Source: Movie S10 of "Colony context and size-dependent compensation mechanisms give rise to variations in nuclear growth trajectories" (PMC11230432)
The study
The authors film colonies of human induced pluripotent stem (hiPS) cells, which grow as epithelial-like monolayers, for about two days in 3D. They segment and track the nuclei to study how nuclear size and shape vary between cells, over time and across the colony.

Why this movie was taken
It is one of three untreated baseline colonies, the "Small" one (starting area about 31,500 µm²). The cells are WTC-11 hiPS cells with endogenously mEGFP-tagged lamin B1, which marks the nuclear lamina. They were imaged by spinning-disk confocal (20x/0.8 NA, 42 z-planes) every 5 min, without a medium change. The frames show not raw fluorescence but maximum projections of computed 3D nuclear segmentations, seen from above. Colour gives each nucleus's height along z: cyan 4 µm, magenta 11 µm. Apparent outlines can mislead because of the projection. The text does not define grey objects; they are probably nuclei filtered out of the analysis, such as those touching the image edge. Clock in h:min; scale bar 100 µm.

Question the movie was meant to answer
How is nuclear height distributed across the colony, and does this change over time?

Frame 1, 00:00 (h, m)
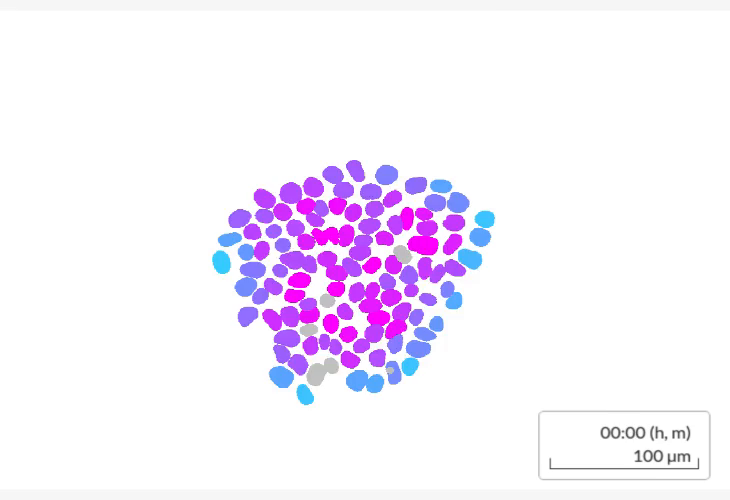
Human iPS cells grow as an epithelial-like sheet, held together by cadherin junctions and anchored to the substrate. Each nucleus is bounded by a lamina containing tagged lamin B1, from which its 3D shape was computed. In epithelia generally, nuclear height follows cell shape: a spread cell, tensioned by its actin and adhesions, flattens its nucleus, whereas crowded neighbours squeeze a cell narrower and taller. Nuclei also grow through interphase, and the lamina disassembles at mitosis. The movie asks how height is patterned across the colony and whether that pattern shifts as the cells proliferate without intervention.

The colony starts as a compact island of roughly a hundred nuclei, already graded from edge to interior. The flattest nuclei, near 5.5–6.5 µm, sit mostly at the free margin, where cells probably spread into open space; interior nuclei average close to 10 µm and many reach 11 µm, the top of the scale. The gradient is uneven: part of the margin carries intermediate-height nuclei, and tall and shorter nuclei adjoin in the interior, perhaps reflecting local packing or cell-cycle stage. A few very tall, lobed or fused-looking outlines may be overlapping or dividing nuclei, or segmentation errors. The few excluded objects lie inside the colony or at its margin, far from the image edge, so they must have been filtered for another reason.

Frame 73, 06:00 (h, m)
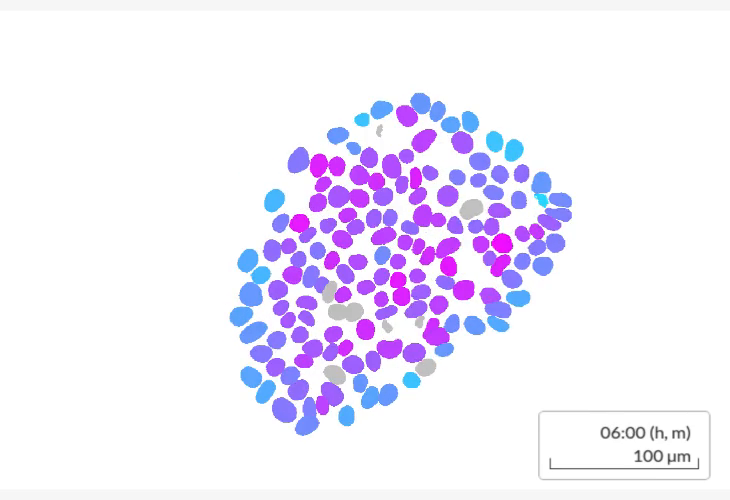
The colony is growing by both division and spreading, and its interior nuclei end up shorter than they began. For about three hours the interior stayed tall, averaging near 9.5–10 µm, even though the colony's area grew by about a fifth in the first two hours; nuclear growth probably offset that early spreading. Interior height then fell by roughly 1 µm, mostly between 03:00 and 04:30. Gaps opened among the tallest nuclei, first near one flank from about 02:00 and later in the centre, and clusters of smaller, mostly shorter nuclei filled these zones. This suggests many neighbours passed through mitosis within a few hours: lamina breakdown removes nuclei from the segmentation, and daughters reappear small. In the raw lamin B1 fluorescence of this field, the early flank gaps hold faint, dispersed signal before small nuclei return, which supports mitosis over segmentation loss there.

Nuclear number rose by roughly half while the colony's area rose by about two thirds, so each nucleus has somewhat more room. Spreading therefore probably relieved crowding, adding to the height drop from young daughter nuclei. The flat rim persists and is now more continuous, so the edge-to-interior gradient survives with a lower peak.

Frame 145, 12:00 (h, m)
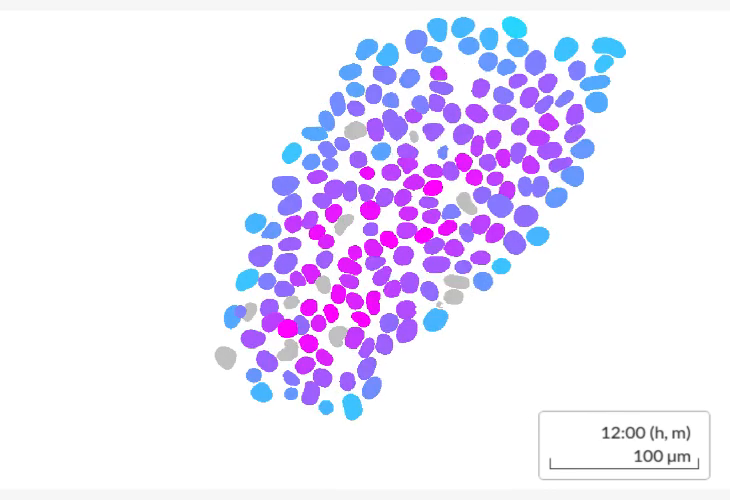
The colony is spreading lopsidedly, and its height pattern follows. The end that was already advancing moved roughly 50 µm further and fanned out, while the opposite end barely advanced and narrowed late as one flank drew in. Behind the advancing front the flat rim is now often two or three nuclei deep, with intermediate nuclei behind it. The tallest nuclei, many with small footprints, are concentrated along the colony's midline and densest toward the lagging end. This fits lateral squeezing where cells have least room, with migrating margin cells probably stretching and flattening their nuclei.

The interior's height drop by 06:00 was partly reversed: its mean climbed back from about 8.6 to 9.1 µm by 08:00, as expected if young nuclei regrew and cells crowded, but stayed below its starting level near 9.8 µm. Another central gap opened around 10:00, bordered by very tall nuclei, and had filled by 11:00. Local rounds of mitosis probably explain this, though rearrangement or segmentation loss remains possible. Nuclear number and colony area each rose by about a quarter, so spreading now roughly keeps pace with proliferation overall, but not in the crowded core.

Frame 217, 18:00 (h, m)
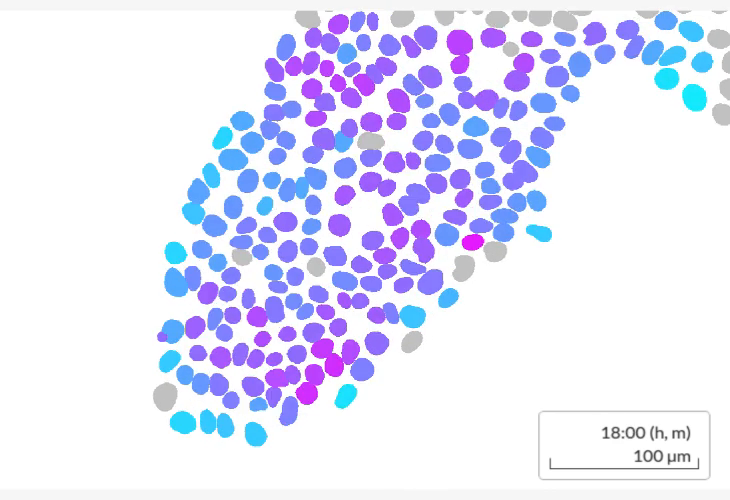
The colony's crowded core has relaxed: from 12:00 to 16:00 the tallest midline nuclei became shorter, many with broader footprints and wider spacing. Broad, low nuclei with few gaps fit cell spreading better than a mitotic wave. The lagging end and its outer flank have now advanced roughly 25–40 µm, probably giving the core room, although the opposite flank drew slightly inward, so part of this is whole-colony movement.

Around 17:00 gaps reopened in the interior beside scattered tall nuclei, and by 18:00 many nuclei were small and of mixed height. Another round of mitosis, probably loosely coordinated among neighbours, would explain this, as before.

The leading end grew out of view, so nuclear number can no longer be compared. Very flat nuclei entered from beyond it, and by 18:00 a strand of mostly intermediate-height nuclei linked them to the colony. They probably belong to a neighbouring colony, though an unseen lobe of this one is possible. Elsewhere the flat rim persists.

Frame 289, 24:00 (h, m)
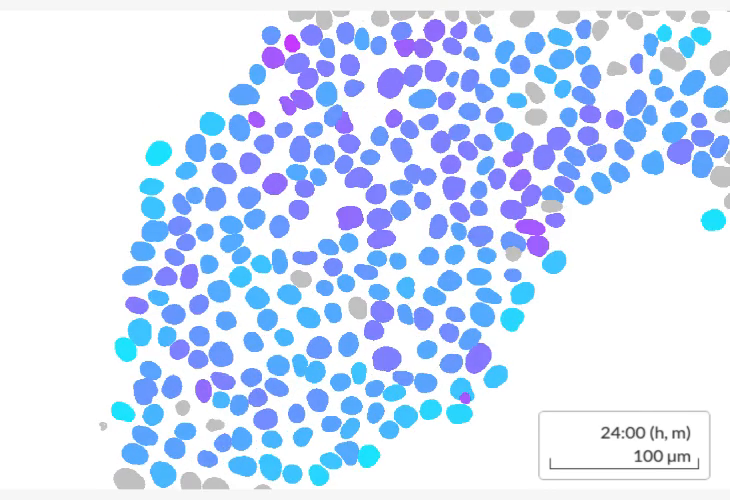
The colony is flattening as it spreads on nearly every visible free side. Its lagging end, the last holdout of tall nuclei, fanned out: the flank facing the cleft advanced roughly 50 µm there, the opposite flank only about 15–35 µm, and the tip has now reached the image edge. Nuclei shortened first on the flank away from the cleft and toward the tip around 20:00, many of them small, as expected after the division round inferred near 18:00. By 24:00 many are broader and well spaced yet still low, so spreading probably now keeps crowding down. The edge-to-interior gradient persists, but is much shallower.

The thin strand has widened into a junction many nuclei deep, and the cleft beside it is filling in. Flat nuclei there gave way to intermediate ones as the margin became interior. Tall nuclei lingered beside the cleft, perhaps because converging cells crowd there. Between 21:00 and 22:00 a gap among them filled with smaller nuclei, probably daughters; new central gaps at 24:00 may mark more mitoses.

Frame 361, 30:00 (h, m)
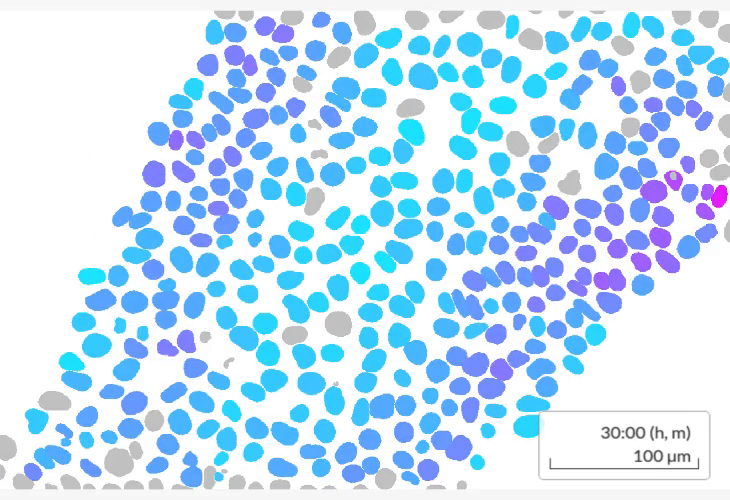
The colony's height pattern has partly inverted: its flattest nuclei now include a broad band through the middle, with taller ones concentrated toward both flanks. The centre was already fairly low at 25:00 and recovered slightly by 26:00–27:00. It then flattened steadily from 28:00, and many of its nuclei are now broad and well spaced. That fits cells spreading, perhaps stretched as both flanks advance outward, better than a wave of small daughter nuclei. Many rim nuclei are still flat, but the rim is patchier.

Concave stretches of margin have filled in, straightening both flanks. Tall nuclei gathered at the outer-flank notch, mainly from 25:00 to 28:00, and around the closing cleft, where they persist. This strengthens the idea that converging cells crowd there. At 28:00 a very tall, lobed outline sat among gaps beside the cleft; it was excluded at 28:05 and gone at 28:10, fragments appeared nearby at 28:20, and small nuclei stood there from 28:30. Local divisions, with nuclei rising just before lamina breakdown, explain this sequence well. New excluded fragments elsewhere could be dying cells or segmentation errors.

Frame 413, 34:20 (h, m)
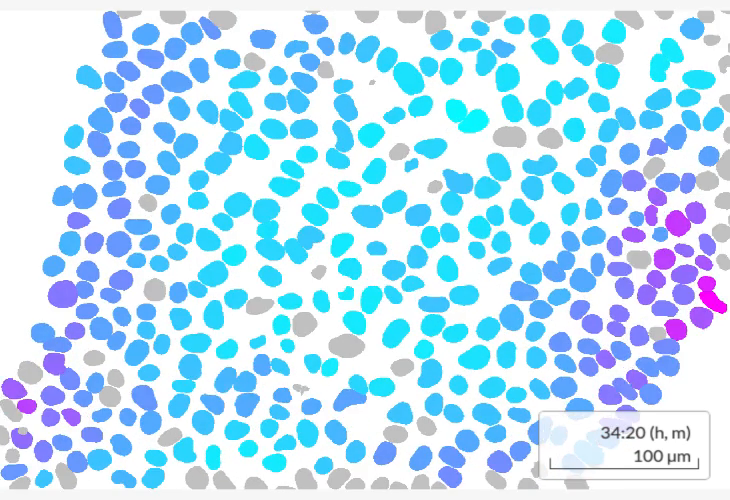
The colony's height pattern has almost fully inverted: the flattest nuclei now fill a wide central region, while both flanks are taller. The centre flattened gradually, with no brief colony-wide loss and return of nuclei, so continued spreading still explains this better than one mitotic wave. The outer flank advanced roughly 40–70 µm along much of its length, and most of its rim nuclei are now of intermediate height. The flat-rim pattern has therefore largely broken down there, perhaps because proliferating cells pack behind the margin faster than they spread.

Tall nuclei have become more concentrated at the nearly closed cleft, where some now reach about 11 µm, while the inner flank farther away has become lower. Converging cells probably still crowd there. With the earlier outer-flank notch now filled, a smaller tall cluster appeared from about 31:00 at a second concave stretch of that flank, where it flares outward toward the lagging end.

Two large excluded nuclei in the centre persist throughout, so they are probably real outlier cells; the small excluded fragments come and go, consistent with cell debris or segmentation errors.

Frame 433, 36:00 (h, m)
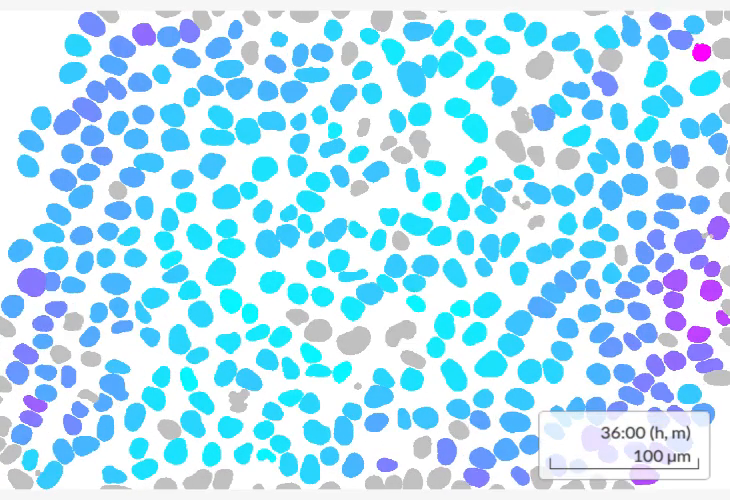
The colony's two flanks are still spreading, and crowding eases where they advance. The outer flank moved about 20–30 µm in 100 minutes, and many nuclei behind its rim became slightly lower and more widely spaced. At its notch, the tall cluster seen at 34:20 soon thinned to a few nuclei as the margin reached the image edge. Here spreading now seems to outpace packing, so the proposed pile-up behind this margin was probably temporary.

Tall nuclei remain concentrated at the cleft, but fewer reach 11 µm. The cluster's older side has flattened, while the tall zone has shifted with the advancing inner margin, as expected if crowding follows the closing boundary.

One outer-rim nucleus stays both tall and broad throughout, so its large volume, not squeezing, probably sets its height.

The centre remains low. Small gaps and excluded fragments became more common in its upper part, consistent with mitoses, cell death or segmentation errors.

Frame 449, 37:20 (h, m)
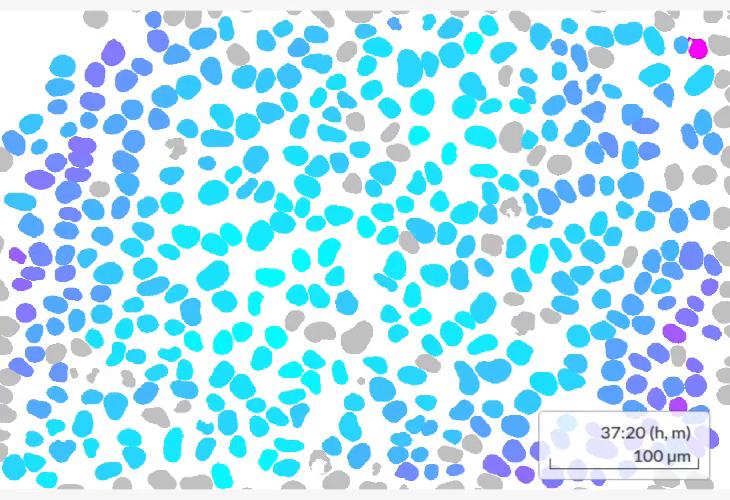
The colony is proliferating through local divisions, and one is now traceable at the outer rim. The tall, broad nucleus noted there rose from about 7.5 to above 9 µm while intact until 36:35, then was a fragmented excluded object at 36:40 and left a gap. Two fragments appeared in that gap at 37:10, and by 37:15–37:20 they were two small, tall nuclei. Lamina breakdown and reassembly in daughters, about 30 minutes apart, explain this sequence, so its large volume probably reflected late interphase growth and its last rise probably mitotic rounding.

In the upper interior, toward the cleft side, a gap widened until 36:40 and then filled with small nuclei, several taller than those in the low centre. A smaller gap beside the two large excluded nuclei filled similarly. Both strengthen the mitosis reading, although migration could contribute.

Fewer nuclei near the cleft remain very tall, so crowding there is probably still easing. The centre stays low, preserving the inverted pattern. One isolated nucleus flips between about 6.5 and 11 µm within single 5-minute steps without changing outline much. That is too abrupt for nuclear growth or crowding and fits overlap with another object, or a segmentation error.

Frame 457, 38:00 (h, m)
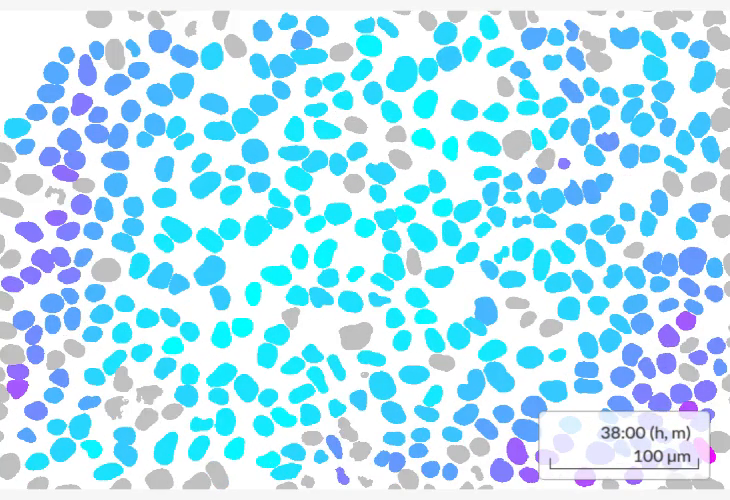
The colony is still proliferating nucleus by nucleus, and entry into mitosis itself seems to raise some nuclei. In the taller band on the flank near the visible free margin, one nucleus was of intermediate height at 37:40, clearly taller at 37:45, excluded at 37:55 and fragmented by 38:00. That order fits a cell rounding up before its lamina disassembles; daughters are not yet visible. A tall neighbour was also excluded at 38:00, and fragmented objects appeared farther along that flank. The isolated nucleus that had flickered to 11 µm was excluded at 37:25 but stayed intact and measured 6–7 µm from 37:30, so its height was not a prelude to division.

One of the two long-lived excluded nuclei in the centre broke into small fragments by 37:35 and left a gap. Lamina breakdown at mitosis fits best, though death is not excluded and no daughters are clear yet. The other remains.

The colony-wide pattern, a low centre with taller flanks, is unchanged, so these height changes are local and brief. The free margin advanced only about 5–8 µm.

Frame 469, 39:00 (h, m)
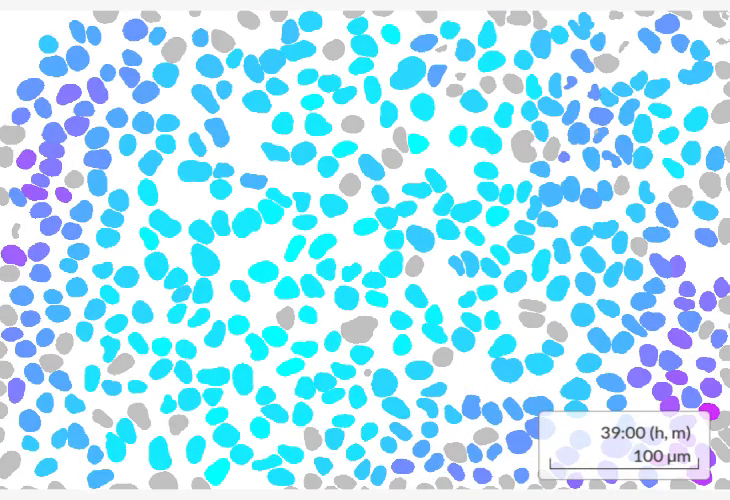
The colony is completing several of the mitoses it had just begun, and daughter nuclei start low or tall depending on where they form. The clearest case is right of centre. A nucleus taller than its neighbours at 38:00 was fragmented by 38:10 and left a gap. By 39:00 thin, side-by-side nuclei lay there, the shape expected of lamina freshly reassembling around separated chromosomes. This strengthens the pre-mitotic rounding idea.

Near the free margin, neighbours divided in turn. The nucleus fragmented at 38:00 was followed from about 38:25 by small, tall nuclei beside its gap, probably its daughters. Its excluded tall neighbour was a broken ring at 38:10 and then gone, and more small nuclei stood there by 38:45. A third nucleus just beyond rose from about 7.5 to 9 µm by 38:15, was excluded at 38:20 and shrank to a fragment by 38:30. Two fragmented objects farther along that flank vanished by 38:10, and small, low nuclei appeared in their gap from 38:40. Neighbourhood packing thus probably sets height soon after division.

A patch of small, irregular, taller nuclei formed in the upper interior, suggesting clustered divisions or over-segmentation. The free margin advanced roughly 15 µm, and nuclei on the opposite flank became somewhat taller, while the centre stayed low.

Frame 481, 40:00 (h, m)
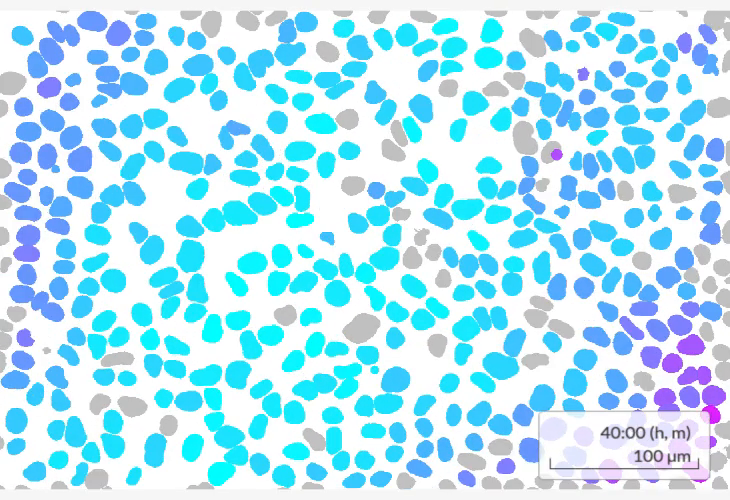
Daughter nuclei from the recent divisions are maturing: the small, irregular nuclei in the upper-interior patch became smooth, larger ovals, and most lost height. Nuclei growing and rounding after lamina reassembly would do this, making clustered division a better reading of the patch than over-segmentation. The thin, side-by-side nuclei right of centre filled out similarly.

Division continues below that patch. Two objects fragmented by 39:30, leaving gaps, and small nuclei stood in those zones by 40:00, probably daughters, though migration could contribute.

Along the flank by the free margin, the tall band peaked around 39:20 and then flattened to mostly intermediate heights. Several nuclei there are now broader, and the margin advanced roughly 15–20 µm, so spreading probably eased the crowding. The opposite flank keeps its tall cluster and the centre stays low. The colony-wide pattern therefore persists, but its flanks now differ more.

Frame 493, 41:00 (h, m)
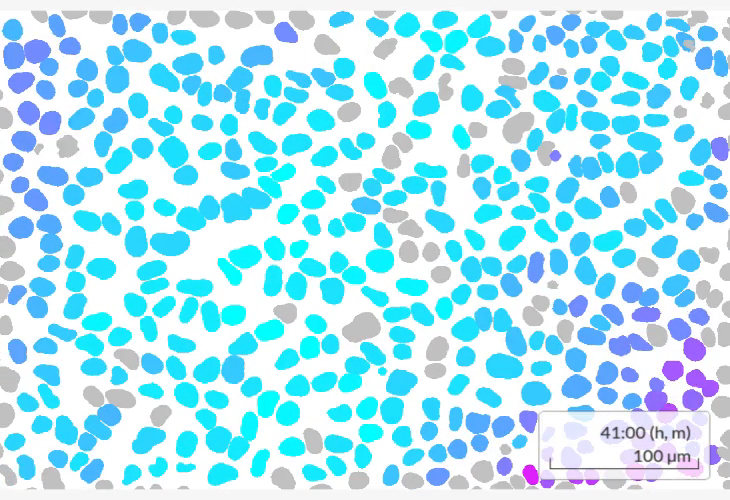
The colony is still flattening from its flanks inward while divisions continue in scattered cells. The flank that had reached its margin lost most of its taller nuclei, which now linger mainly in its upper part; nuclei in the upper interior also dropped to nearly the level of the low centre. Continued spreading, plus maturation of recent daughters, would explain this. The tall cluster at the old cleft persists, so crowding probably remains local there.

Just beside that cluster's lower-lying neighbours, an elongated excluded nucleus vanished by 40:10. The gap persisted until about 40:40, and two small, low nuclei occupied it by 40:50. This fits lamina breakdown and reassembly in daughters. Late in the hour, a nucleus in the upper interior and another beside the cleft became taller than their neighbours, possibly rounding for mitosis, though their division is not yet visible.

A tiny, raised object beside an excluded nucleus persisted without growing, so it is more likely a nuclear fragment or dying cell than a young daughter.

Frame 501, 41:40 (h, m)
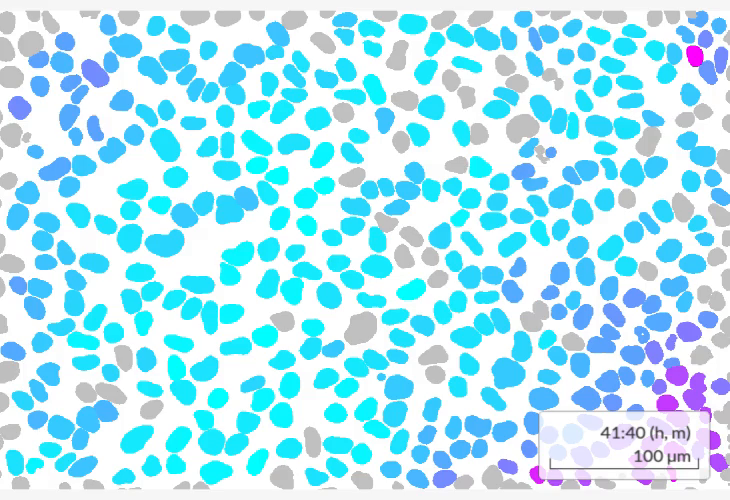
The colony is completing another set of scattered mitoses, and dividing cells seem both to rise and to deform their neighbours. The tall nucleus flagged beside the cleft was excluded by 41:15, fragmented at 41:20 and gone by 41:25, leaving a gap still without clear daughters; rounding before lamina breakdown fits it. Within the tall cluster, one nucleus was excluded at 41:00, fragmented at 41:10 and then lost, as another beside it had been at 40:55–41:00. Wedged between these two, a third nucleus was pressed into a narrow crescent and rose from about 7 to above 9 µm by 41:10–41:15, then appears as an intact, intermediate-height nucleus again from 41:20. It did not divide, so rounding neighbours probably squeezed it. Small nuclei in that zone by 41:40 are probably the neighbours' daughters.

Daughters grow quickly. Beside the cleft, fragments at 41:05 gave way by 41:15 to two small, low nuclei that moved apart and visibly filled out by 41:40.

The other flagged nucleus, in the upper interior, appears to have lowered without breaking down, so its height was probably transient crowding or overlap. Near the upper edge, one nucleus read about 11 µm at 41:10, 7 µm at 41:20 and 11 µm again from 41:25; such jumps fit overlap or segmentation better than rounding. The low centre and tall cleft are unchanged.

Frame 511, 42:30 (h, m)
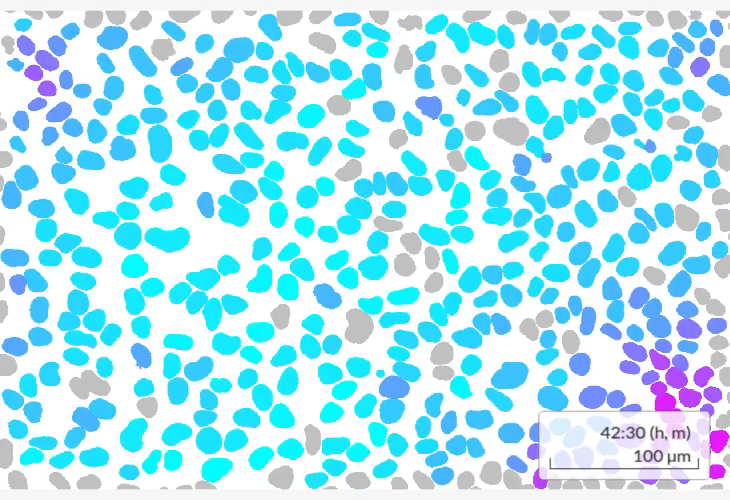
The colony is running staggered mitoses, and this interval shows both ends of the process. On the shallow side of the cleft cluster, two neighbouring nuclei were excluded and lost roughly 10 minutes apart between 42:05 and 42:30, leaving a gap, as expected for successive lamina breakdown. Farther toward the upper interior, an elongated excluded nucleus was gone by 41:50; fragments appeared in its gap at 42:15 and became small nuclei by 42:30. A nearby gap likewise gained fragments at 41:50, then small, low, rounding nuclei from 42:05. Fragments can therefore mark lamina reassembling in daughters as well as breakdown.

In the low centre, two nuclei rose above their neighbours by 42:30, as did one above it; pre-mitotic rounding is possible, but no breakdown is visible yet.

The nucleus near 11 µm at the upper edge dropped, rebounded at 41:55 and was lower from 42:05, so overlap or segmentation now fits better than extrusion.

The tall cleft cluster persists, and a small tall cluster formed on the opposite flank, probably through local crowding. The centre otherwise remains low.

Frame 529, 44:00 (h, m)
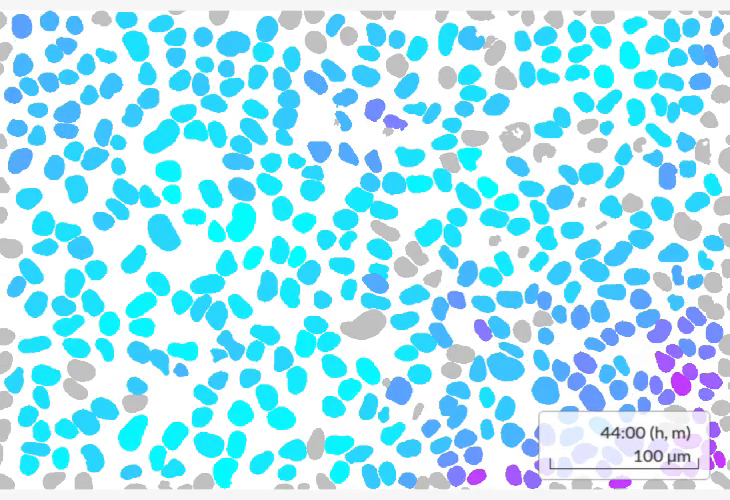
The colony is running a busy round of staggered mitoses, and sister pairs are now recognisable. In the interior toward the cleft, two excluded nuclei present at 43:15 were gone by 43:30. By 44:00 each gap held two small fragments roughly 20 µm apart, as expected for lamina reassembling around separated chromosomes. Nearer the cleft cluster, a nucleus fragmented at 43:15 left a gap; thin fragments at 43:45 became small, low-to-intermediate nuclei by 44:00.

A large excluded nucleus in the upper interior stayed intact through 43:45, then became riddled with holes, consistent with lamina breakdown, though death or segmentation failure could look similar.

Fewer nuclei in the cleft cluster reach 11 µm, while intermediate heights extend farther around it. Fresh daughters and spreading probably lower its peak, though part is hidden by the clock. The opposite flank's tall cluster had faded to intermediate heights by about 43:15, so that crowding was brief. The centre stays low.

